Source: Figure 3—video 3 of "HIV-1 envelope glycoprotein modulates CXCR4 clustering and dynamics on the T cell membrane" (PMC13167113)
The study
The authors use single-particle tracking in TIRF microscopy, which lights only about the lowest 90 nm of the cell, to follow the HIV-1 co-receptor CXCR4 at the membrane of living human T cells exposed to HIV-1 envelope proteins or to the chemokine CXCL12.

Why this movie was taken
It is the gp120-VLP condition of a set of three (fibronectin alone, VLPs without envelope, VLPs with X4 HIV-1 envelope). The cells are Jurkat T cells with their own CD4 but no endogenous CXCR4, transiently transfected with CXCR4-AcGFP (green), on coverslips coated with fibronectin plus gp120 VLPs. Each green spot is a particle of one or more labelled receptors; spot brightness is used to estimate receptor number. The VLPs are not described as labelled here. The caption also says "steady state (FN)", apparently carried over from the control. Single panel, 37 °C, captioned 10.2 frames/s (methods: 100 ms per frame); the file seems to repeat frames, so elapsed time is uncertain. Scale bar 3 µm.

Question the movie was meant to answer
How are CXCR4 particles distributed at the membrane, how bright are they, and how do they move, when the cell is on gp120 VLPs?

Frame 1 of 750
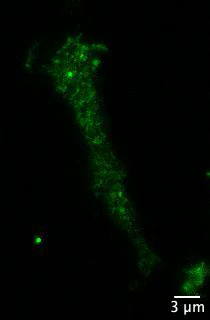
The Jurkat T cell is stretched over fibronectin and gp120-bearing VLPs, and its CXCR4-AcGFP marks the membrane pressed against the glass. CXCR4 is a seven-helix G-protein-coupled receptor that normally reads CXCL12 to guide migration. Earlier work shows that it exists as monomers, dimers and larger oligomers, and that CXCL12 shifts it toward bigger, slower clusters. X4 gp120 binds CD4 first, then changes shape and engages CXCR4. Because these VLPs carry many envelope copies, they could gather several CD4 and CXCR4 molecules at one site; the experiment asks whether that changes particle size and mobility.

The cell is already adherent and elongated, about 28 µm long, with a broad end that bears thin projections and a narrow opposite end. Integrin binding to fibronectin probably supports this shape, but one frame cannot say which end leads. CXCR4 covers the whole contact as dense, dim puncta, with a few much brighter spots, mostly in the broad end. Those could be receptor clusters, possibly at VLPs, but also vesicles just under the membrane or overlapping particles. The VLPs are unseen, and mobility cannot be judged yet. The isolated bright spot off the cell is probably shed membrane or debris.

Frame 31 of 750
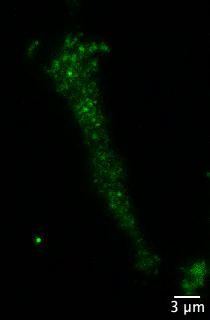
CXCR4 now shows two kinds of behaviour. Most of the dim puncta change arrangement from one moment to the next, as expected if small receptor particles diffuse in the membrane, although they are too crowded to follow individually here and noise adds to the flicker. The brightest particle in the broad end instead holds its position throughout, varying in intensity and ending somewhat dimmer. From about frame 23 a weaker companion stands about 0.6 µm beside it. The off-cell spot also stays fixed, so stage drift is not masking movement.

That particle could be many receptors held together through CD4 and envelope on a glass-bound VLP. A docked vesicle, an endocytic pit or a cytoskeletal trap would also stay put, and immobile CXCR4 can occur without envelope: in related cells on fibronectin alone, about 12% of particles were immobile (PMC11383527). Its dimming could reflect bleaching, loss of receptors or a small rise of the membrane out of the TIRF field.

The cell keeps its outline, while one projection's tip brightens and fades, probably as its membrane shifts against the glass. This interval is at most about 3 s, too short to judge migration.

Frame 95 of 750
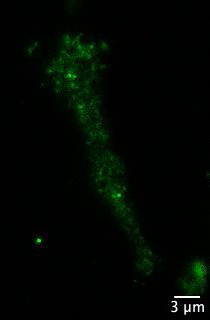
CXCR4 keeps its two behaviours: the dim puncta continue to rearrange, while at least two bright particles stay local, the one in the broad end and another in the narrower part of the cell. For most of these 6 s or less, each moves much less than free diffusion would allow, so both are probably tethered or confined, by envelope on a VLP or by the cell's own structures.

The broad-end particle brightens again around frames 70–85, so bleaching alone cannot explain its earlier dimming. Receptors may have joined it, or the membrane may have come closer to the glass. Its companion, about 0.6 µm away, is brightest around frames 43–49 and then flickers, so the two are probably neighbouring clusters or parts of one membrane structure. From about frame 89 the brighter particle starts to slip toward the waist, by about 0.3 µm at frame 95, while the off-cell spot stays still. A particle fixed to the glass should not do this, so its holder may itself be mobile.

The membrane joining one projection's tip to the broad end has faded, leaving the tip as an isolated contact, probably because the stalk lifted or thinned. The cell body has not travelled.

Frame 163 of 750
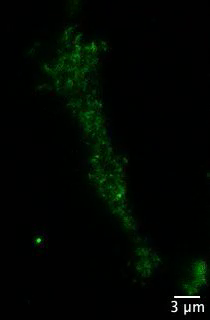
The T cell carries its brightest CXCR4 particle inward. Between about frames 89 and 117 the particle moves 0.7 µm from the far edge toward the waist, in a steady line, then stops and stays at its new place to 163. At most 3 s passes, so the speed is about 0.25 µm/s or more. Its companion shifts the same way by about 0.3 µm, which suggests that the local membrane or cortex moved. Actin flow in other Jurkat contacts averages 0.09 µm/s and reaches 0.36 µm/s (PMC2912367), so cortical transport is plausible; a motor-driven vesicle under the membrane is another possibility. Either argues against an unbroken, rigid link to a glass-bound VLP. The particle loses about half its contrast as it moves, while the off-cell spot hardly dims, so it probably shed receptors or rose slightly. In contrast, the particle in the narrower part keeps its place and brightness and is the better candidate for a lasting anchor.

The broad end also remodels its edge, probably through actin. Projections at its far edge reach up to about 0.7 µm further and a thin one appears at its side, while the isolated tip fades strongly. Near the opposite end, the neck dims from about frame 140, leaving a separate terminal contact, probably because the neck thinned or rose off the glass.

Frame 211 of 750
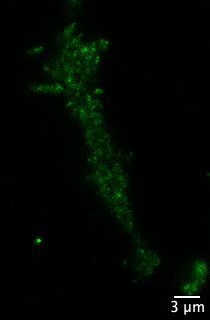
The T cell brings more of its finger-like projections into contact with the glass, and CXCR4 is carried in their membrane. The side projection shows its tip first; its stalk then fills in toward the cell body, until by frame 211 a straight finger nearly 4 µm long joins the broad end. Its tip advances only about 0.8 µm, so most of the gain is probably an existing filopodium settling into the TIRF zone, with some actin-driven extension. The isolated tip also returns as a brighter short segment, so its earlier fading was probably lift-off rather than permanent retraction. The margin between these projections recedes or lifts.

The two long-lived CXCR4 particles stay where they were. The one in the narrower part dims around frames 177–181, then recovers at the same site. The displaced broad-end particle, now near the finger's base, also holds still and keeps its contrast apart from flicker. Whatever moved it has therefore let go, or it has reached a new trap. Such stops fit a cortical trap or a site that exchanges receptors; a new envelope contact is possible, but neither spot identifies a VLP.

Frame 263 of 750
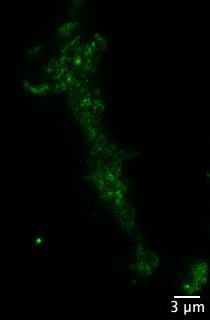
The T cell's side finger changes from straight to hooked. Its CXCR4-bearing tip curls and reaches about 0.6 µm further out by frame 263, then the shaft bows and its base dims by 254–263. A finger gripped at its outer part will bow if its base is pushed or twisted, so actin forces at the root are a plausible cause, but partial lift-off could look similar. A projection at the far edge also becomes a separate contact patch, while a thin one midway along the cell reaches about 0.7 µm further. The cell is testing the surface locally without travelling.

Bright CXCR4 again differs in stability. The spot near the finger's base and the one in the narrower part flicker and dim but remain at their sites, so receptor is held there for many seconds. A concentration near the broad-end corner, strongest at frame 220, gives way to a string of puncta by 228, so it either dispersed or left the TIRF zone. Inside the broad end a new bright particle appears within about a second, between frames 253 and 261. That is quick for clustering by diffusion alone, so a vesicle or fold arriving at the glass is a good alternative.

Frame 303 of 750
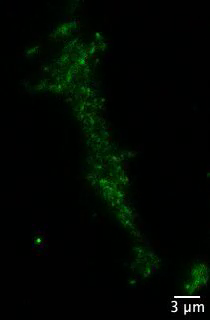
The T cell loosens its side finger while keeping its main body in place. The hook is already broken up and dimmer by frame 270. Faint CXCR4 then links its base to the broad end again by 290, while its outer half nearly vanishes by 303. This fits the shaft lifting outward of the base or pulling back, so any grip on its outer part was short-lived. Near the opposite end, a small separate contact brightens from 270 and remains, probably a thin process touching down beside the terminal contact.

The CXCR4 particle that appeared near frame 260 in the broad end stays recognisable and creeps about 0.3–0.4 µm, mostly in one direction, while the off-cell spot stays fixed. Slow movement with the cell cortex could explain this; rigid attachment to a glass-bound VLP fits poorly. The older particle near the finger's base is steadier and still holds receptor. The one in the narrower part fades into a crowd of neighbouring puncta, but an excess of receptor remains at its site, so a lasting trap there is still likely. The cell thus has both creeping and stationary CXCR4 at once.

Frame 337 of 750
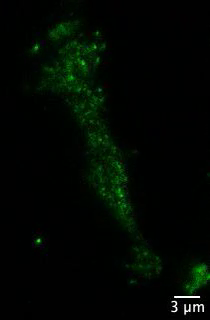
The T cell gives up most of its side finger's contact without moving its body. CXCR4 in the finger's outer part brightens again at frame 309, so the near-loss at 303 was partly brief lift-off. It then fades to a stub, and by 337 only dim membrane marks the base. The midway projection dims to little more than its tip. The isolated segment beside the broad end appears as a compact bright contact at 337, probably because its tip presses closer to the glass, though gathering receptor would look similar.

The creeping CXCR4 particle seen at 303 weakens around 309–320, regains contrast at 326–337 and by then has edged about 0.2–0.3 µm further in the same inward direction. The return close to its old position suggests one structure that dipped or exchanged receptors, drifting slowly with the cortex. About 2 µm away, the older particle near the finger's base keeps its site throughout, with only modest dimming. Envelope on a VLP, a cortical trap or a membrane close to the glass could each hold it. Dim puncta still rearrange everywhere.

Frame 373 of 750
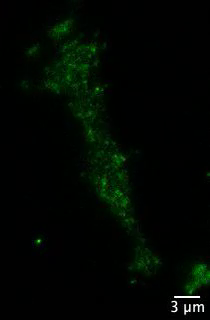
The T cell brings part of its side finger back into contact without moving its body. A small CXCR4-bearing contact returns about 2 µm beyond the broad end at frame 355, a faint strand joins it to the cell at 361, and it stands alone again by 373. It returns about as far out as the finger had reached, so the earlier loss was probably largely lift-off rather than full retraction, though a new process is possible. The neighbouring segment is dimmer and elongated again from 343, so its compact form lasted under a second.

In the broad end, the creeping CXCR4 particle moves another 0.4 µm inward by about frame 347, making nearly 1 µm since it appeared, then stops and fades. Slow inward movement followed by loss fits transport with the cortex and then dispersal, or uptake away from the glass. The particle near the finger's base behaves differently: it flickers but keeps its site. A spot at the margin, at the waist, brightens repeatedly at one site, most strongly at 373. Receptor is therefore held for very different times in neighbouring places. Envelope binding remains possible but unproven.

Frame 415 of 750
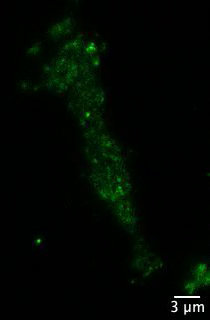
The T cell abruptly presents concentrated CXCR4 at the glass. The broad end's corner is moderately receptor-rich by 411; by 415 a bright patch about 1 µm across stands there, with a smaller one about 1.8 µm away and a compact spot at the waist. Between 413 and 415, at most about 0.2 s, the large patch nearly doubles in peak brightness. That is short for assembling so much receptor by diffusion alone, so receptor-rich vesicles or membrane folds probably entered the TIRF zone. Rapid clustering remains possible. The off-cell spot is not brighter, so illumination does not explain it. The smaller patch lies where receptor was already concentrated at 387–394, again suggesting a recurrent site, but none of these identifies a VLP.

The waist-margin spot seen at 373 dims by 381 but brightens at or near its site at 393 and 403–407 before fading again, so receptor is repeatedly caught or pressed to the glass there. The particle near the finger's base dims around 407–415. The one in the narrower part holds its site. The side finger reconnects faintly at 387–401, then breaks up into separate contacts, consistent with axial movement. The body stays in place and dim puncta keep rearranging.

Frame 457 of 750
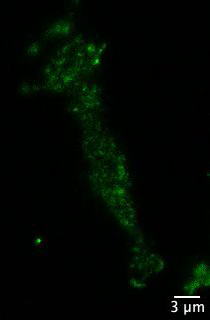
The T cell keeps CXCR4 concentrated at the broad end's margin while redistributing it between two nearby sites. The large patch at 415 shrinks to a point by 422, is diffuse by 436 and partly recovers at 443. By 457 the second site, about 1.8 µm away, is the brighter. Around 422–429 puncta link the two sites around a darker centre. This favours a ruffle or fold whose parts shift in height against the glass over a single VLP-bound cluster, although repeated capture at both sites remains possible. The waist spot is gone by 422, so its hold, or its stay in the TIRF zone, was brief.

The junction between broad end and waist loses contact along one side by 450–457, probably through local lift-off or edge retraction. At the opposite end, the small process beside the terminal contact lengthens from a dot to about 1.7 µm, consistent with more of it settling onto the glass. The cell body has not travelled, and dim puncta still rearrange.

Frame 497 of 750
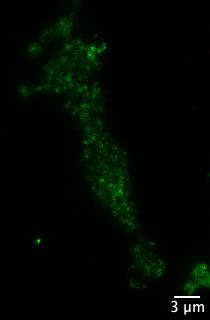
The T cell keeps one corner of its broad end rich in CXCR4, but the receptor there does not hold a fixed particle form. By frame 464 the two bright margin sites have become a broader patch. Receptor then stands out along the adjoining short projection at 470–484 and condenses into a patch near the first site by 497, while the second site dims. These shape changes, within at most about 4 s, support a ruffle or fold shifting in the TIRF zone, though local receptor capture remains possible.

Inside the broad end, the long-lived CXCR4 particle near the finger's base still marks its site to within about 0.2 µm, though its outline varies with passing neighbours. In the narrower part the older bright spot also stays, and a second one forms about 2.6 µm from it between frames 479 and 491. So the contact keeps stationary receptor sites while its folds shift; envelope binding cannot be separated from cortical trapping.

The side finger fades, then regains a linked contact by 490–497, while the process beside the terminal contact dims and the neck leaves a clearer gap. Contact is therefore redistributed locally, probably mostly by axial movement, and the body still does not travel.

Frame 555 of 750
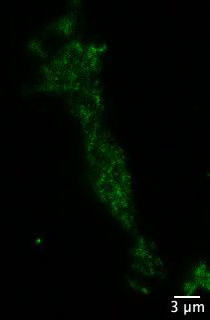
The T cell re-lays membrane along the side of the junction where contact had thinned at 450–457. By frame 526, discrete CXCR4 puncta line a nearly straight margin from broad end to waist, and the notch is filled. Return within about 3 s favours local lift-off followed by resettling, or a thin edge spreading back, over lasting retraction. By 555 the opposite side of the junction has dimmed, so contact is again exchanged locally without body travel.

At the broad-end corner, the patch seen at 497 becomes a streak by 507, separate puncta by 516 and a bright tip cluster by 526, then persists in changing form, as expected of a shifting ruffle or fold. The long-lived particle near the finger's base, by contrast, reaches its end: it has faded slowly, and after about frame 551 its site no longer stands out. Bleaching, receptor loss or departure from the TIRF zone could each finish it. In the narrower part both bright spots hold their sites, apart from flicker, so trapping there outlasts it; VLP binding remains unproven.

The side finger's tip fades after 526. Near the opposite end, the small process lengthens to nearly 3 µm and the neck gap narrows, probably by settling onto the glass.

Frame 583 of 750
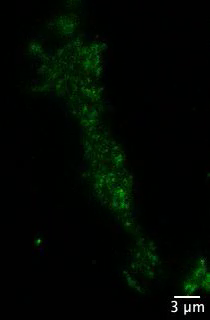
The T cell keeps CXCR4 concentrated in a few regions, while the form of the concentration changes within a second. At the broad-end corner, the tip cluster breaks into separate puncta by 564, then a spot stands about 1 µm inward at 569, and by 583 only a diffuse patch remains. The lower waist brightens at nearly one place, within about 0.3 µm, at 569, 578 and 583. This suggests a short-lived trap or a recurrent close-contact site; receptor held by envelope on a VLP would look the same. Just beyond it the waist's contact thins around 575–577 and recovers by 585, probably through brief lift-off.

In the narrower part, CXCR4 forms short streaks beside receptor-poor gaps at 564–574, then patches by 583. Such elongated forms fit membrane ridges shifting against the glass better than single diffusing particles. Beneath these changes, its two long-lived bright sites remain occupied.

Puncta now nearly bridge the neck, so the terminal contact was probably never detached, only raised. The small process beside it extends about 0.7 µm at one end. The body does not travel.

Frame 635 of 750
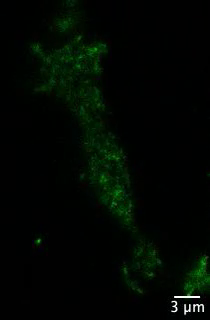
The T cell's contact across the waist is thin and keeps flickering rather than breaking once. A narrow receptor-poor band crosses it at about 593–599 and again at 607–615; signal there falls to roughly half that of the neighbouring contact, then recovers within about a second each time. With both parts of the cell in place, membrane rising and resettling fits better than severing or migration.

At the broad-end corner, CXCR4 alternates between two places less than 2 µm apart. Receptor stands out at the tip at 603, along the side margin at 607–609, 615–617 and 627–631, and at the tip again by 635. Switching about once a second suits a rocking fold or ruffle more than one VLP-held cluster, though exchange between two traps is possible.

The lower waist no longer shows a lasting spot, so its earlier hold was brief. By contrast, the narrower part toward the neck stays rich in CXCR4, and two bright sites there stay occupied while the puncta around them rearrange. Sustained close contact or confinement could explain this; envelope binding remains unproven.

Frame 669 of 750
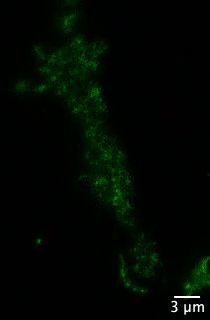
The T cell lowers several thin processes back onto the glass while its body stays in place. Beyond the side finger's stub, a faint CXCR4-bearing contact appears at frame 652 and brightens until 669 at nearly the same place, about 2.3 µm out. Gradual brightening without outward travel suggests an existing finger settling into the TIRF zone more than new growth. A short projection midway along the cell, on the side opposite the earlier one, gains a visible stalk by 663. The process beside the terminal contact becomes a brighter hook about 5 µm long, through settling, extension or both.

The waist's contact narrows around 641–657 and refills by 661–663, again consistent with brief lift-off.

At the broad-end corner, receptor switches among several patches, then stands out little by 669. Meanwhile a bright spot at the margin where the broad end meets the waist stays within about 0.3 µm from 658 to 669, at most about 1 s. Local capture, possibly by envelope, or a close-contact fold could hold it, but this is too brief to show stable anchoring. The narrower part's two bright CXCR4 sites, dimmer now, still hold receptor at their old places.

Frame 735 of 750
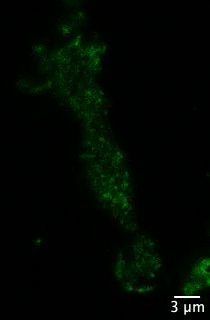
The T cell joins its terminal contact to the hook-shaped process beside it. From about frame 670 CXCR4-bearing membrane fills the gap between them; by 703–711 the side of the gap is as bright as the lobe, and by 735 the two form one rounded footprint about 5 µm across with a brighter rim. The hook is therefore probably the rim of the same terminal lobe, whose middle had been raised. The side rim also shifts outward by about 0.6 µm, so real spreading probably contributes as well as settling.

The bright CXCR4 spot where the broad end meets the waist is gone by 680, so its hold was brief. At the broad-end corner, a patch about 1 µm across stands out at 702, breaks up by 713, and receptor is concentrated there again by 735, consistent with a recurrent fold or trapping site. In the narrower part, the two long-lived bright sites end: one fades by about 700, and the other, occupied since the first frames, after about 725. The region stays receptor-rich, with puncta still rearranging. Bleaching, receptor loss or a local rise could end them.

The side finger's tip holds its site until about 713, then fades, and a faint curved strand remains by 735. Contacts turn over while the body stays put, and no spot identifies VLP binding.

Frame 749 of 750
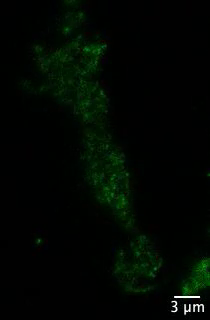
The T cell keeps its terminal lobe on the glass as one footprint over this last interval, at most about 1.4 s. CXCR4-bearing membrane still links the lobe's centre to its side rim. The rim dims toward the level of the interior and a receptor-poor slit remains along its far edge, supporting one unevenly apposed lobe. The neck gap persists, the waist dims again by 749, and the side finger's strand breaks into faint remnants, probably by local lift-off.

The broad-end corner stays receptor-rich while its form changes. In the narrower part, a bright CXCR4 spot holds its site at 740–744. The one at 747 lies about 1 µm away, so it may be another particle, and neither is distinct by 749.

Over the whole movie, then, CXCR4 behaves in three ways: many dim puncta rearrange, folds and margins carry short-lived concentrations, and a few bright sites hold receptor for tens of seconds. One of the long-lived particles moved 0.7 µm before settling, and the clearest one in the narrower part kept its place almost to the end. Whether gp120 enlarges or slows particles needs tracking against the fibronectin and envelope-free VLP controls.

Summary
CXCR4 lies in the T cell's membrane, so TIRF reports both where the receptor is and where the membrane is close to the glass. Over 750 frames (at most about 73 s), dim CXCR4 puncta rearranged across the contact, consistent with diffusing particles. A few bright sites lasted much longer. The brightest broad-end particle moved 0.7 µm inward between about frames 89 and 117 (at most 3 s), then stayed near the side finger's base, dimming, until about 551 (54 s). A spot in the narrower part kept its site from frame 1 to about 725 (71 s). Another broad-end particle appeared near 260, crept nearly 1 µm inward and faded by about 385. Other concentrations were brief, such as the margin patch that brightened within 0.2 s at 415.

The cell body stayed in place while its edges exchanged contact. A side finger formed by 211 (about 21 s), loosened by 303–337, and partly returned several times. The waist thinned and refilled repeatedly. The terminal contact filled out from about 670 to a lobe about 5 µm across by 735 (about 72 s). Rapid, reversible changes suggest membrane rising and settling, probably with some actin-driven remodelling.

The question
The movie answers partly. CXCR4 is distributed over the whole contact as many dim puncta with fewer bright spots or patches (frames 1, 211, 415, 583, 749). Brightness is uneven and changes quickly, but receptor number cannot be read by eye because membrane height, overlap and bleaching also alter it. The off-cell spot lost about three-quarters of its signal, while the cell's total stayed nearly level, so receptors in the contact were probably replenished, unless the display was corrected. Most puncta rearrange, a few sites hold receptor for tens of seconds, and some bright particles creep inward. The fibronectin-only and envelope-free VLP movies also show bright sites lasting tens of seconds, so such persistence alone is not evidence of envelope binding. No spot identifies a VLP, and whether gp120 enlarges or slows particles needs tracking over many cells.

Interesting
1. The brightest particle travels 0.7 µm in one step and then stops for tens of seconds (85–121, then to 551). Cortical actin flow could carry it to a trap, or it could be a vesicle; a rigid link to the glass during the step is unlikely. I am confident of the movement, not its cause. Imaging CXCR4 with actin, an endocytic marker and labelled VLPs would separate these.

2. The broad-end corner repeatedly concentrates CXCR4 (415–526, 603–637, 702, 749), switching place about once a second at times, whereas the narrower part holds a fixed spot (1–725). The first looks like a ruffle, the second like a trap. The contrast is clear; the cause is uncertain. A membrane dye alongside CXCR4 would separate membrane height from enrichment.

3. The terminal contact grows from a small footprint (1) to a broad lobe (749), its signal nearly tripling, after a separate-looking process joins it (670–711) and its side rim moves outward. This could be settling of a raised lobe plus new spreading, perhaps early change in polarity. I am confident of enlarged contact, not its mechanism. Volumetric membrane and actin imaging over minutes, with and without envelope, would distinguish these.

